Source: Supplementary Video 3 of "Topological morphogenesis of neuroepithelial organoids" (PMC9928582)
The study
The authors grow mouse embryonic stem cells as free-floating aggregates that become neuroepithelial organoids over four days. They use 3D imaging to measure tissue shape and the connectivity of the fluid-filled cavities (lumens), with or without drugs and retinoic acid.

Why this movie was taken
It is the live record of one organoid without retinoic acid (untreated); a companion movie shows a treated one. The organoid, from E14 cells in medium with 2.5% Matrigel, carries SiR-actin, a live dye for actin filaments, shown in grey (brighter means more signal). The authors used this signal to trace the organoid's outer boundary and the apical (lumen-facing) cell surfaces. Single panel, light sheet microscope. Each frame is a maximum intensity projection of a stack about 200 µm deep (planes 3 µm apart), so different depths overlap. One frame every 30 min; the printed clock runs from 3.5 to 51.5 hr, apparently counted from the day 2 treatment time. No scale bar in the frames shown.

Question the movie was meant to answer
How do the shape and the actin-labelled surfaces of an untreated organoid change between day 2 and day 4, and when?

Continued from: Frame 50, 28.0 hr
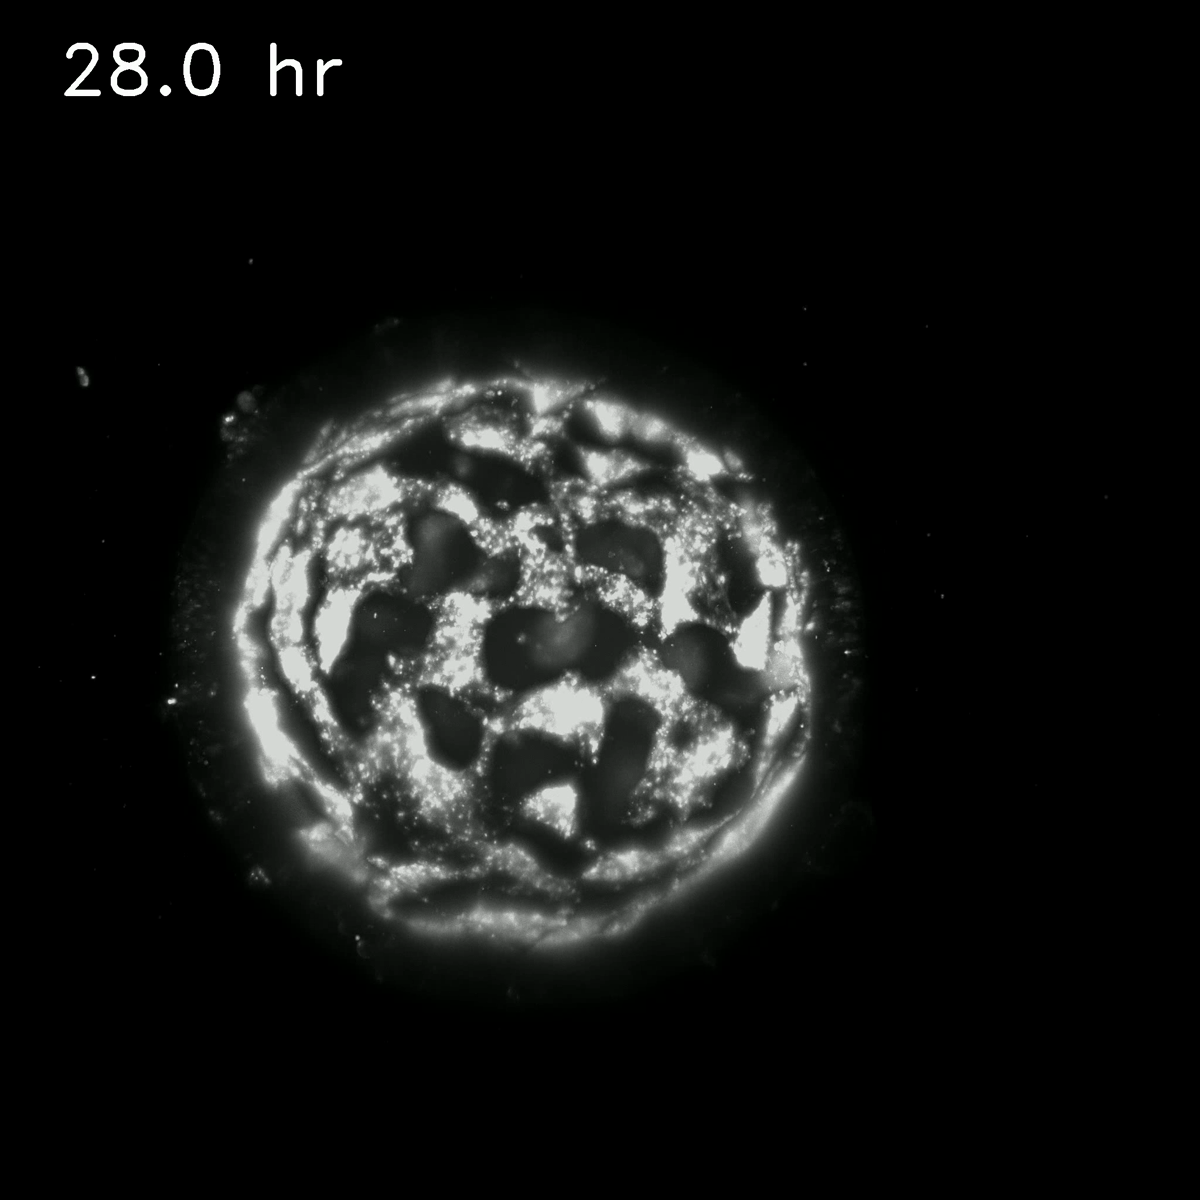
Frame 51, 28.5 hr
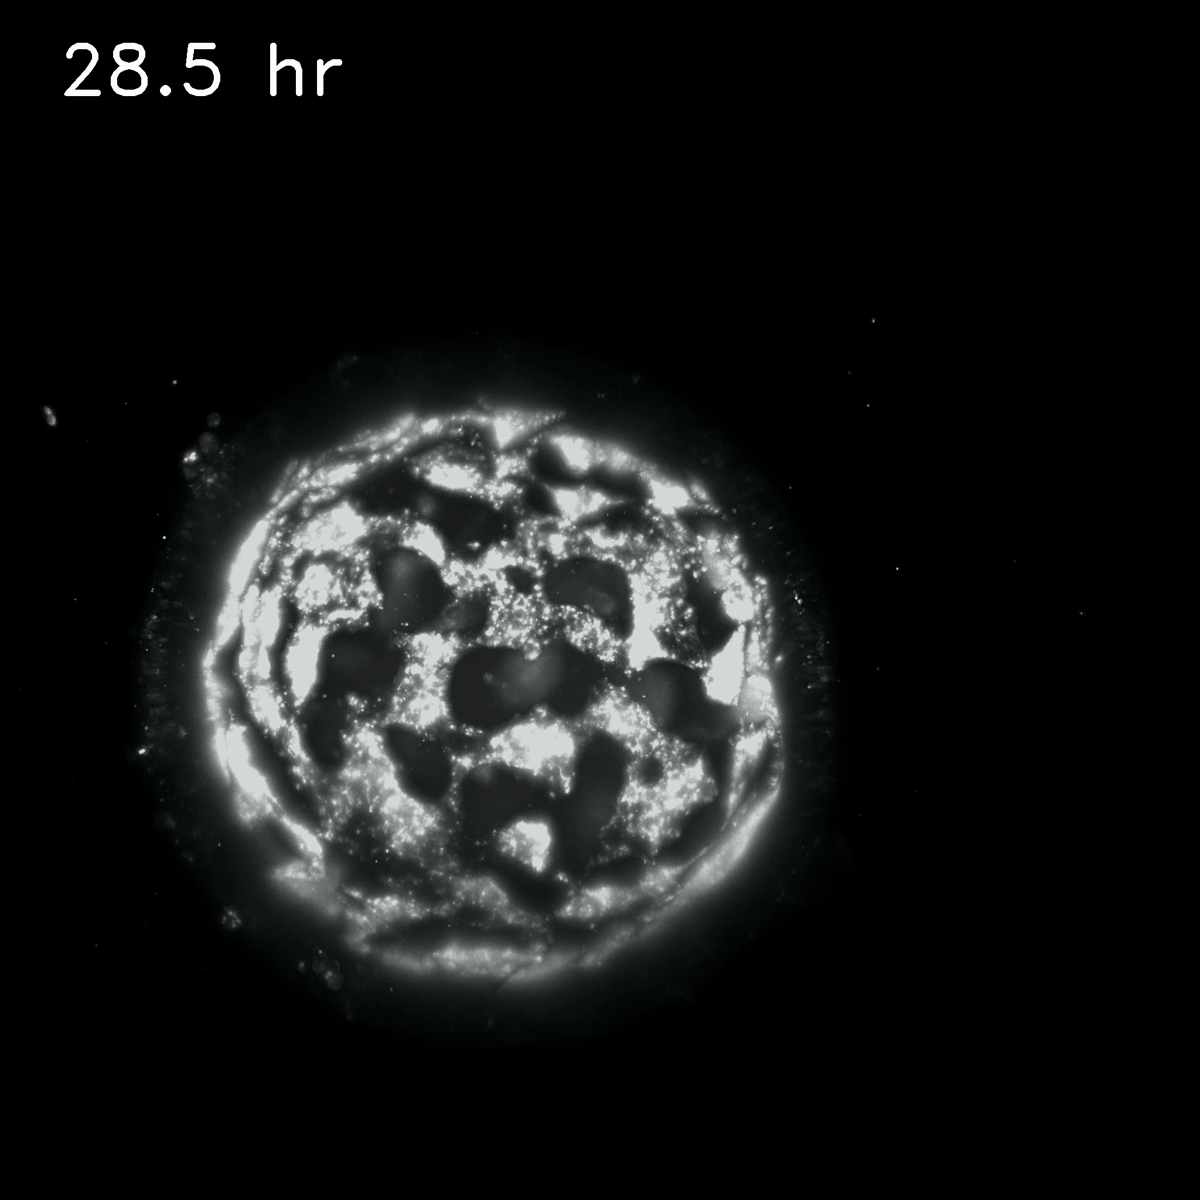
The apical network again mostly holds its layout, but it makes small local adjustments at its edges. In the lower domain on one flank, a small dark spot already visible at 28.0 hr becomes rounder and more sharply bounded by granular actin. In the upper part of the network, another small gap appears more fully enclosed as actin gathers along its upper edge. Short-range shifts of apical cortex or protrusions around a cell or small cell group probably explain both, although a slight change in tilt or depth overlap could look similar.

The large gaps, the main links and the isolated lower domain persist, so junctions and cortical tension are probably keeping the surfaces in place while their granules keep rearranging. The organoid's displacement is again shared by nearby debris, and it shows no measurable growth. This half hour adds no evidence of lumens opening into one another.

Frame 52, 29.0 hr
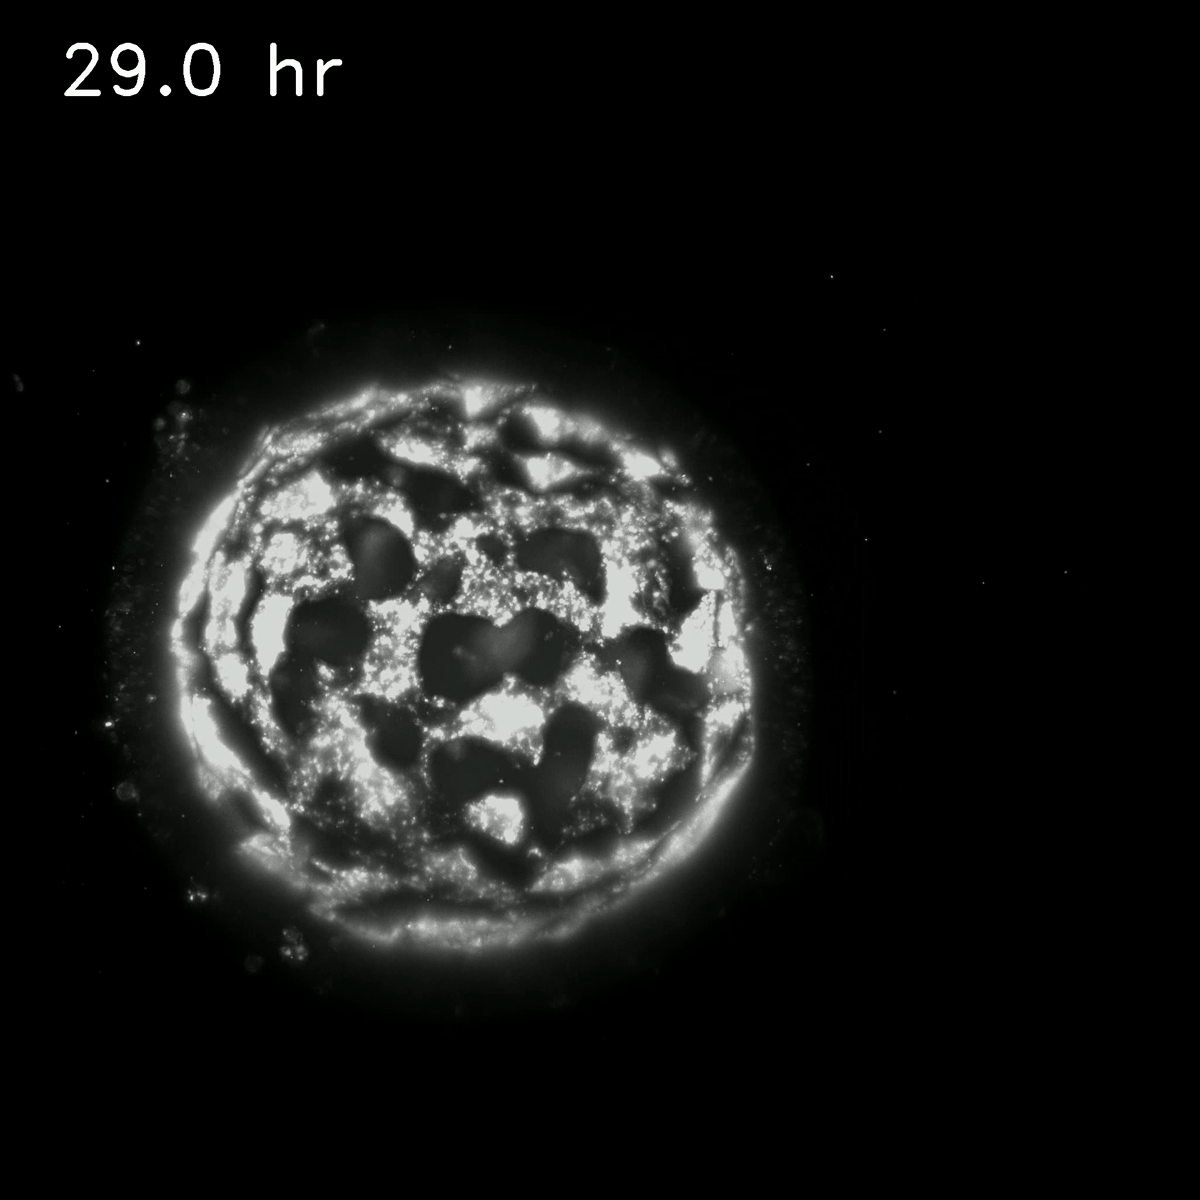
The apical network keeps its architecture for another half hour, while its cortex keeps fluctuating locally. In the lower flank domain, the spot I described as becoming rounder and more sharply bounded is now smaller and irregular, with granular actin encroaching on it, so that change was a fluctuation and not the start of a lasting opening. A small rounded bump on the actin margin projecting into the large central gap also flattens into a blunt point, as a short-lived bleb or apical protrusion might. Conversely, a dark patch within the lower domain on the opposite flank becomes somewhat clearer, perhaps as cells shift beneath the surface, though slight tilt could do the same.

The main gaps, the links and the isolated lower domain persist, which fits junctions holding domain borders while actin turns over within them. The whole organoid again drifts with nearby debris, without measurable growth or evidence of lumen fusion.

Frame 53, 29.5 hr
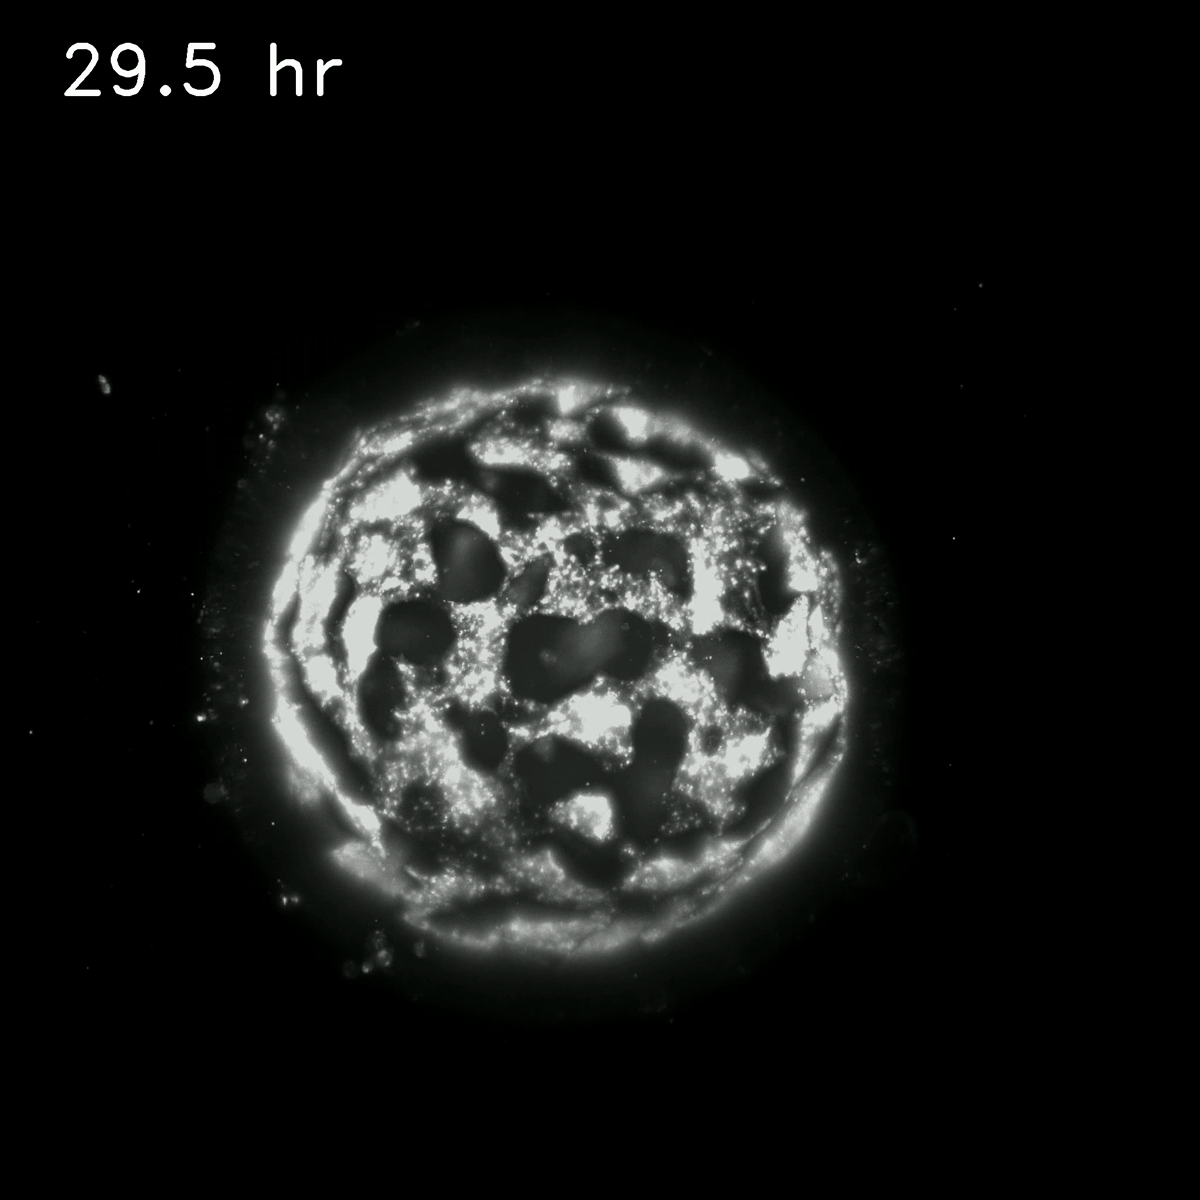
The apical network again keeps its architecture, with small adjustments where actin borders the cell groups. Within the lower domain on the flank opposite the chain, the dark patch noted last time becomes rounder and better bounded, and two nearby gaps gain smoother edges. Cell bodies pressing against a tensed apical cortex could round these openings, although slight tilt could sharpen them too.

On the chain's flank, the small spot in the lower domain persists with a rounder edge, but its interior stays partly filled with faint granules and is no darker than before. It has now lasted at least two hours, so a small cell group or apical pit whose covering actin fluctuates is a reasonable guess. The blunt point projecting into the central gap has flattened further, consistent with a retracting protrusion.

The large gaps, the main links and the isolated lower domain all persist, so junctions probably keep stabilising the network as its cortex turns over. The organoid and the surrounding debris return together to roughly their position of an hour and a half or more ago, so the recent shifts were movement of the sample or stage and not migration. There is no measurable growth, and nothing here demonstrates lumen fusion.

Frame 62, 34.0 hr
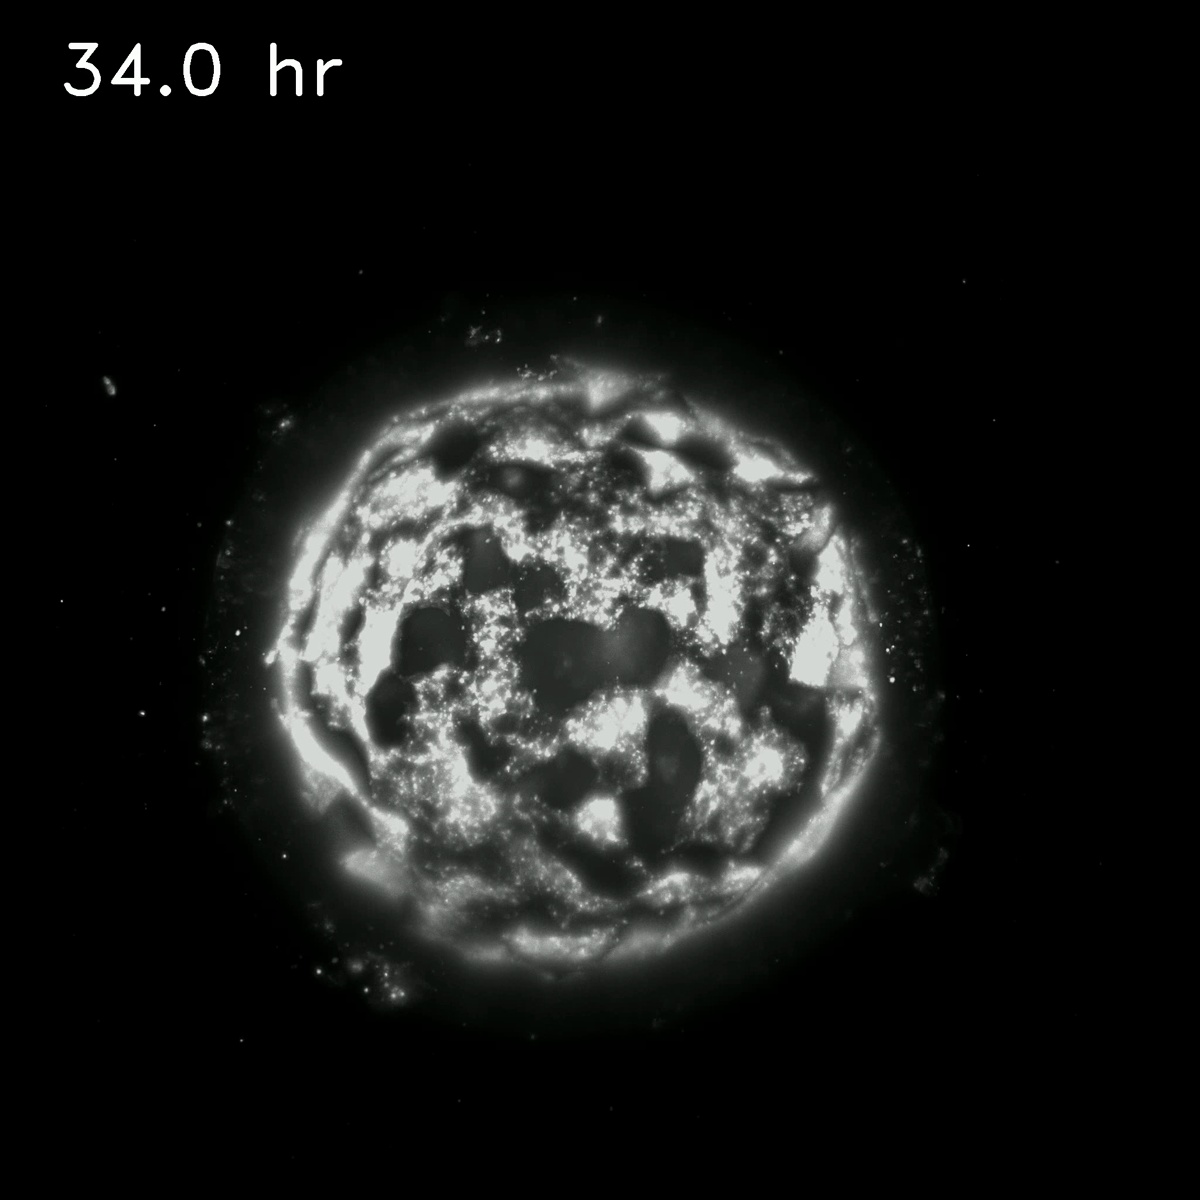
The apical surfaces are spreading over some cell groups while other gaps widen or persist, so the network becomes more connected. Granular actin encroaches gradually on two upper gaps, one on each side of the central domain, which narrow most clearly after about 32.5 hr, and a continuous actin edge curves over the one away from the chain. Lower down, sparse actin partly divides a previously open gap and brings the isolated domain closer to the central surface. New apical membrane and cell rearrangement could both produce this, although slight tilt may contribute. The large central gap and the elongated one below it persist.

The small spots in both lower domains lose their distinct borders from about 32 hr. The one on the chain's flank had lasted over four hours, so it was more than a flicker but not a lasting pit.

The bright apical rim becomes more angular, with a notch on the chain's flank from about 30.5 hr and a later peak. Both lie beneath the dim outer layer, whose surface stays smooth and round, so the apical surface is changing shape inside an intact tissue. Uneven apical tension or an incompletely joined seam between two apical surfaces could explain the notch. The outer diameter grows by about 4%. Lumen fusion remains undemonstrated.

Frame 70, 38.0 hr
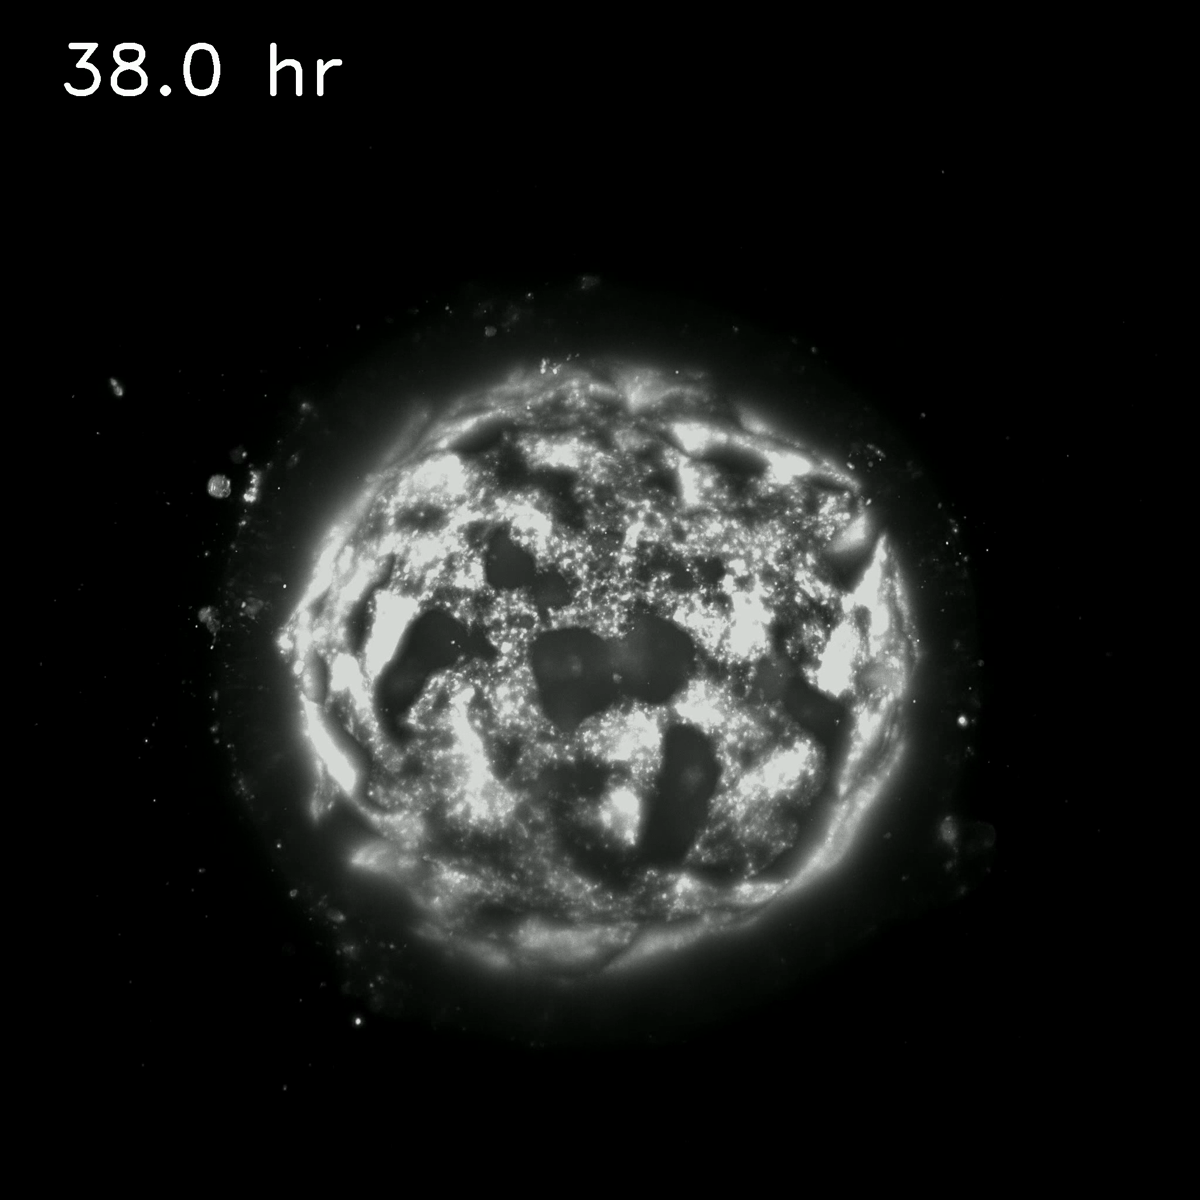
The apical network keeps remodelling in opposite directions: granular actin spreads over some cell groups and clears from between others. The upper gap beside the chain breaks into small openings by about 36 hr and is almost covered by 38 hr, while the bright surface below it broadens. The upper gap on the other side of the central domain, which had been narrowing, instead opens into its small neighbour from about 35.5 hr. On that same flank, two adjoining gaps become one elongated gap. Local apical expansion alongside cell rearrangement probably explains both outcomes, although depth overlap could hide or reveal a bridge.

The large central gap and the elongated gap below it persist, so borders there remain stable, perhaps held by junctional tension.

The notch in the apical rim deepens into a sharp cleft between two edges of apical surface, while the outer layer passes over it unbroken. The cleft is therefore not an opening in the organoid's outside; a fold, or two apical surfaces overlapping without joining, would fit. The outer diameter grows by about 4% but the bright rim by only about 2%, so the weakly labelled layer between them is thickening, perhaps as its cells elongate or divide.

